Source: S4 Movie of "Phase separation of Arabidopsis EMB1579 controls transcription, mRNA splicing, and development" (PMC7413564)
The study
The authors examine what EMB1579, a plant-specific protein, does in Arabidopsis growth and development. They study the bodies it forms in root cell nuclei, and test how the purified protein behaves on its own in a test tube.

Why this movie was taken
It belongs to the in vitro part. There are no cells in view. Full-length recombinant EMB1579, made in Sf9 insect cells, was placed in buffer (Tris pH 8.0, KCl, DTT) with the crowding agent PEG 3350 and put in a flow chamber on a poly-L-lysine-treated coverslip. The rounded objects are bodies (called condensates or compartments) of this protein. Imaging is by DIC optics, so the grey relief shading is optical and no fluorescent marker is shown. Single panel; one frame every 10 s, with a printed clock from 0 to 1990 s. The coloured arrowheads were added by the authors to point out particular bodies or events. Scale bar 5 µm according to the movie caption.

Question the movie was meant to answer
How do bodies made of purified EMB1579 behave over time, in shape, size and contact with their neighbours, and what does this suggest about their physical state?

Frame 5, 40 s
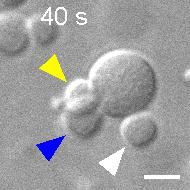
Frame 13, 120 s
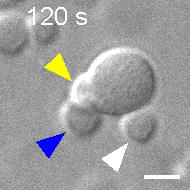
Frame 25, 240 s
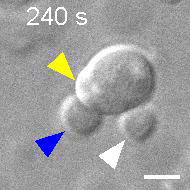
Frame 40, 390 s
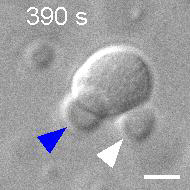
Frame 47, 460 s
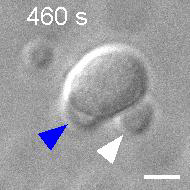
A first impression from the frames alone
Long wait at a close contact, then a wide neck within one 10 s step. Seen: this droplet lay against or overlapped the large body from about 40 s. It kept a sharp notch and a traceable rim until 900 s, and at 910 s the notch was a broad saddle with no inner rim. The first neighbour began to merge by about 50-120 s, although the droplets are of similar size and share the same buffer. Inference: opening the contact, rather than flow of the protein phase, set the delay. A drained buffer film, interfacial charge, a protein-rich surface layer or a height offset could each hold it. A long, variable wait followed by a fast opening resembles a rare rupture event and is not explained by the background.

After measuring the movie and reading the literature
Refocusing made slow droplet merging look sudden
A protein droplet that seemed to wait about 15 minutes beside a larger one and then join it in a single 10-second step had already been moving in since about 7 minutes, and most of the apparent jump came when the microscope was refocused.

The question was whether one EMB1579 droplet waited almost 15 minutes at its large neighbour and then opened a wide neck within 10 s, as a barrier at the contact would predict. The evidence is one droplet in one movie. The decisive test, a side view or z-stack, does not exist here, and the paper's other movies contain no comparable contact.

The picture does change at 910 s: a notch with an inner rim becomes a smooth saddle. But the focus changed in the same frame, sharpening rims away from the contact. The movie holds one large control. At 1380-1390 s focus slipped, and the already merged body regained a notch and an inner rim; both disappeared at 1400 s when focus returned. That refocus removed 3.0 px of lower notch and 1.1 px of right notch, against 3.4 and 2.05 px at 910 s. The droplet's outer edge and the rim contrast did not step at 910 s. Total length did, by about 2 px, through the opposite, halo-bearing edge; the control refocus also shortened it, by 1.6 px.

Three results limit this reading. The right notch lost twice as much as in the control. The two focus changes are not identical on the left rim. And small focus jitter did not predict notch depth. A minor real relaxation near 910 s therefore remains possible.

The larger movement came earlier. Length was steady to about 340 s; the droplet moved in sharply at 440-480 s, then its edge relaxed with a fitted time of 166 s. Rim contrast reached background by about 750-790 s, and both notches were already shrinking from 740 to 900 s. The paper's Fig 2K agrees: a lobe is present at 760 s. I infer gradual merging from about 440 s, though part of it could be sliding over or under the body.

About half of the reported wait was thus slow movement. What held the droplet for the first 400 s is untested. A drained film or surface charge could do it, as could a height difference or adhesion to the coated glass. The blue-arrowed droplet began to join about 60 s earlier, which is suggestive timing only.

The paper says the droplets fuse and reports no wait; its other droplet figures, 5, 6 and S9, show no fusion series. Fusion barriers from surface charge are already proposed (PMC11053090). The fast opening after 870 s is best treated as mainly a focus artefact.

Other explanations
1. Fast neck opening at 910 s after film or barrier rupture (first reader). For: largest smoothed frame change in that stretch (7.03); right notch loss exceeds the control; small-jitter test null. Against: simultaneous focus jump, frame-141 control, no outer-edge or rim-contrast step. About 7%.
2. Mixed: refocus plus a small real relaxation around 910 s. For: excess notch loss; notches already shrinking. About 30%, and compatible with the best explanation.
3. For the 40-440 s plateau, barrier at contact (film, charge, surface layer). For: extent flat to 340 s, then shortening in about 50 s. Against: equal-height contact not shown; rim lost focus. About 30%.
4. For the same plateau, height offset or sticking to the coated glass, released when the blue-arrowed droplet joined. For: blue began overlapping at about 380 s, the body lengthened about 3 px, white moved in about 60 s later. Against: timing only, n=1. About 40%; remaining 30% undecided.
5. Droplet sliding over or under the body during 440-740 s without joining. For: the body's rim could be traced through the overlap to about 740 s. Against: outline later relaxed as one body. About 25% for part of that interval.
6. Splice or stage jump: clock continuous, outer edge does not jump. About 1%.

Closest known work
Nearest for the untested barrier idea: PMC11053090 (opened). Same: proposes that higher surface charge could make condensates more stable against fusion. Differs: coacervates, no single-pair wait. After this paper and the source, nothing new is left except one undetermined plateau of about 400 s in EMB1579.
PMC11788481 (opened): simulated condensates kinetically arrested before fusing. Differs: simulation.
PMC8758715 (opened): commentary on MEG-3 clusters stabilising PGL-3 droplets. Differs: second protein.
PMC8514506 (opened): fusion times of about 30-1774 ms at 3 µm radius. Differs: other proteins, trap-based, far faster than the 166 s relaxation here.
PMC8924231 (opened): coalescence slowed by maturation. Differs: simulation.
PMC13261584 (not opened; abstract): Arabidopsis AtGRP2 droplets with low fusion dynamics under crowding. Similar in kind.

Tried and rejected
Column-wise notch depth was corrupted by the arrow mask and background before frame 92. The polar tracer missed the droplet before frame 75, so earlier values were discarded. The outer-edge track alone mixes drift of the body with approach, so extent along one line was added. The fixed-window rim contrast could be confounded by movement; a following window gave the same end time but is noisier and rises at 450-490 s. Test of small focus jitter against notch depth: null. Whole-image difference and Laplacian cannot separate focus from shape.

